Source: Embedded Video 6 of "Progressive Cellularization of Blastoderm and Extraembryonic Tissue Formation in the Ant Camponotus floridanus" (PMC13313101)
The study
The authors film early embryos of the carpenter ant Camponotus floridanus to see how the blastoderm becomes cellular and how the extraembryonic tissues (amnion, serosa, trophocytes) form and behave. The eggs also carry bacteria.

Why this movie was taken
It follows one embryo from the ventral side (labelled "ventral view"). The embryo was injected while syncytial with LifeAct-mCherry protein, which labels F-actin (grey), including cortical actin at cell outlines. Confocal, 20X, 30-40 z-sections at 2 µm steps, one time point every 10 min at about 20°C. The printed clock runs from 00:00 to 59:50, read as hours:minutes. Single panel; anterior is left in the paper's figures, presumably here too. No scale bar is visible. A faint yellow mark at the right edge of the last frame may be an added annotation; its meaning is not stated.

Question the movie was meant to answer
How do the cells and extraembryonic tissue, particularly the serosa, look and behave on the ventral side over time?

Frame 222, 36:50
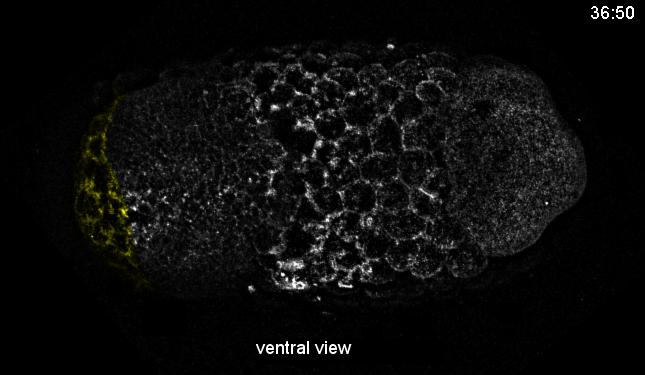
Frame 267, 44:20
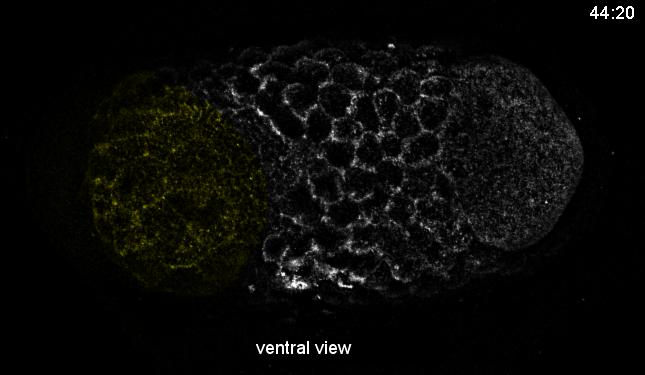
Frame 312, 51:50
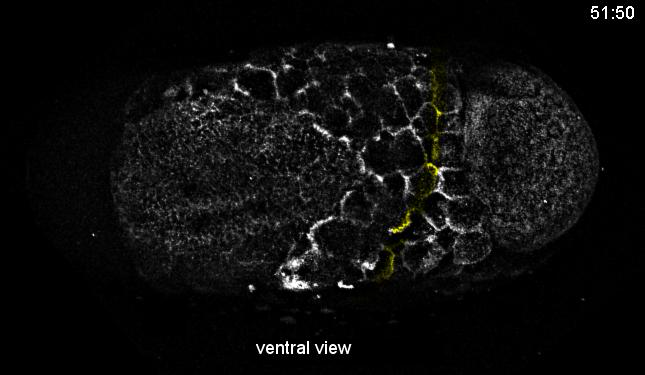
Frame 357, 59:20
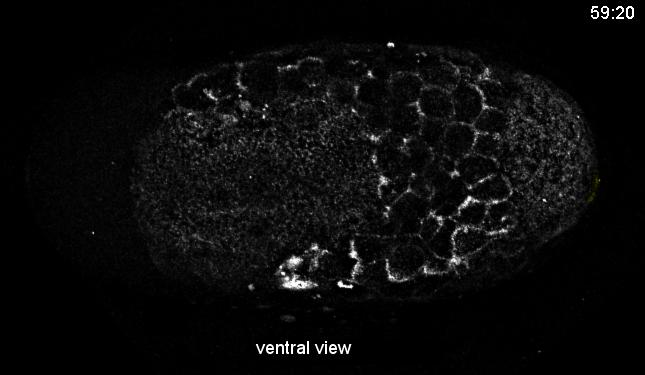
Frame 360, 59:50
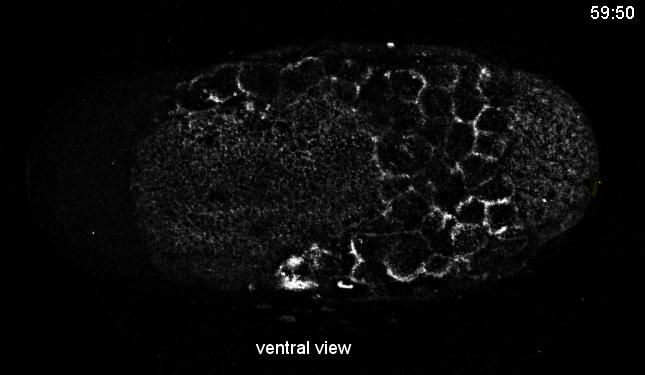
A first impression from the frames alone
Longitudinal grooves and bands appear in the covered embryo and may be gastrulation folds. Seen: once the serosa covers the embryo, the fine-grained tissue is no longer uniform. A dark, curved groove is visible by about 44:20-46:00, and a lens-shaped outline lies beside it at 47:50. From 49:30 to about 56:20, roughly parallel dark lines and brighter bands run along the egg axis, then fade toward the end. The notes do not explain them. Established: in honeybees the mesoderm is a ventral plate whose edges separate from lateral ectoderm, and the ectoderm then closes over it. Inference: the parallel lines could be the edges of such a plate, so this whole-egg movie may record ant gastrulation beneath an already spreading serosa. Serosal wrinkles, or folds of embryo or amnion compressed by the retracting anterior end, are the main alternatives.

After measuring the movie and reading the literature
A closing ventral groove in one ant embryo
In this film of one carpenter-ant embryo, a broad strip of cells on the belly side narrows between two approaching borders until only a groove is left, which probably shows future inner (mesoderm) tissue moving inside while the outer membrane is still spreading over the egg.

What cannot be tested comes first. There is one ventral embryo, no cross-section and no mesoderm marker, so movement of cells into the interior is inferred.

In that embryo the groove is real, and it is the end of a longer event. A dark line flanked by two bright rims runs along the embryo from about 44 h and is deepest at 47.8-49.5 h. Its contrast reaches 0.51, against 0.04-0.12 before 35 h, 0.17-0.19 in the upper half of the same embryo and 0.10-0.23 for perpendicular lines. Its fading needs care: image brightness jumps by about 60% at 51:10, and by 56-59 h the contrast is at background.

Kymographs show where it came from. From about 20 h a ventral plate with bright cell outlines is set off from dimmer lateral tissue. The gap between its borders falls from 97 px at 34.8 h to 31 px at 48.2 h, about ten cell widths to three. Lateral tissue on the upper side moves ventrally at about 1.4-3.7 px/h and the middle is nearly still; at 25-29 h there was no such flow. Tissue on the lower side moves the other way, clearly in one strip and weakly in the other. The approach is lopsided, 52 px from above and 14 px from below, so a small roll may contribute. Fixed spots on the egg barely move.

The best reading is gastrulation. The paper's staging supports it: stage 6 begins with ventral mesoderm invagination, and fixed embryos show serosal spreading at stages 6 and 7. A serosal wrinkle is less likely because the plate and the ventral flow precede the serosa, but most of the narrowing occurs while the serosa is passing. The text and Figures 1-4 do not point out the groove; images of Fig S2 could not be displayed.

In Nasonia and honeybee, lateral ectoderm closes over a broad mesodermal plate, and this movie resembles them. But the flow changes smoothly over some 50 px, so it does not show free edges sliding over the plate rather than compaction or infolding.

There is no independent repeat: the three-view movie holds the same ventral recording, and the rest do not show this side at this time. Chen et al. 2025 was not available and may already show the stage in fixed embryos. This is a new case of a known kind, of interest for its live timing. Reslicing the stacks at 34-50 h, more of the 20 ventral recordings, and twist or snail staining would decide it.

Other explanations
1. Serosal wrinkle or shadow: about 10% for the main groove. Against: plate and borders exist, and lateral tissue moves ventrally at 34-37 h, before the yellow-marked serosa reaches most of the strip (roughly 39-45 h), and the lines are continuous across that passage. For: most narrowing and all of the deep groove come during or after serosal passage; serosal cell outlines are visible there.
2. Buckling of germ disc or amnion as the anterior end retracts: about 10%. Against: lengthwise compression would favour transverse folds (inference). The paper says amnion is no longer under the disc at stage 6.
3. Rolling of the embryo: about 3% as the whole cause. A roll would move both borders the same way; they move oppositely. The lopsided movement suggests some roll adds to the narrowing.
4. Another midline groove, such as neural: about 2% (inference).
5. Display artefact: excluded for the groove by null regions and no saturation; the brightness jump at 51:10 does affect the fading phase.

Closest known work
Nearest: PMC4968023 (opened, passages), Nasonia: no ventral furrow; the epithelium breaks at the mesoderm border, free ectoderm edges migrate over the mesoderm and meet at the ventral midline; extraembryonic tissue expands around the end of gastrulation. Same: wide ventral plate, converging borders, midline closure. Differs: breakage and free edges are not resolved here, and serosal spreading overlaps the narrowing.
PMC12505272 (opened, passages): live honeybee imaging with optical sections, lateral ectodermal sheets converging above the mesodermal layer. Same kind of event live in another hymenopteran.
PMC13313101 (opened): same embryo; names ventral mesoderm invagination as a stage criterion only.
PMC8883978 (opened, passages): Nasonia TollC outlines the presumptive mesoderm border.
PMC5042651 (abstract only): infolding versus ingression in flies.
What is left as new: live timing and rates of the narrowing in one ant embryo and its overlap with serosal spreading.

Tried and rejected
Sliding of an edge over the plate versus compaction: fine flow profile is smooth, undecided; a coarser profile looked more step-like at 36.5-39 h and is not relied on. Egg drift, saturation and chance lines tested and rejected for 44-51 h. s003 rejected as a replicate. Plate cells could not be followed individually after about 36 h. Searches found no ant gastrulation paper in PMC apart from the source.

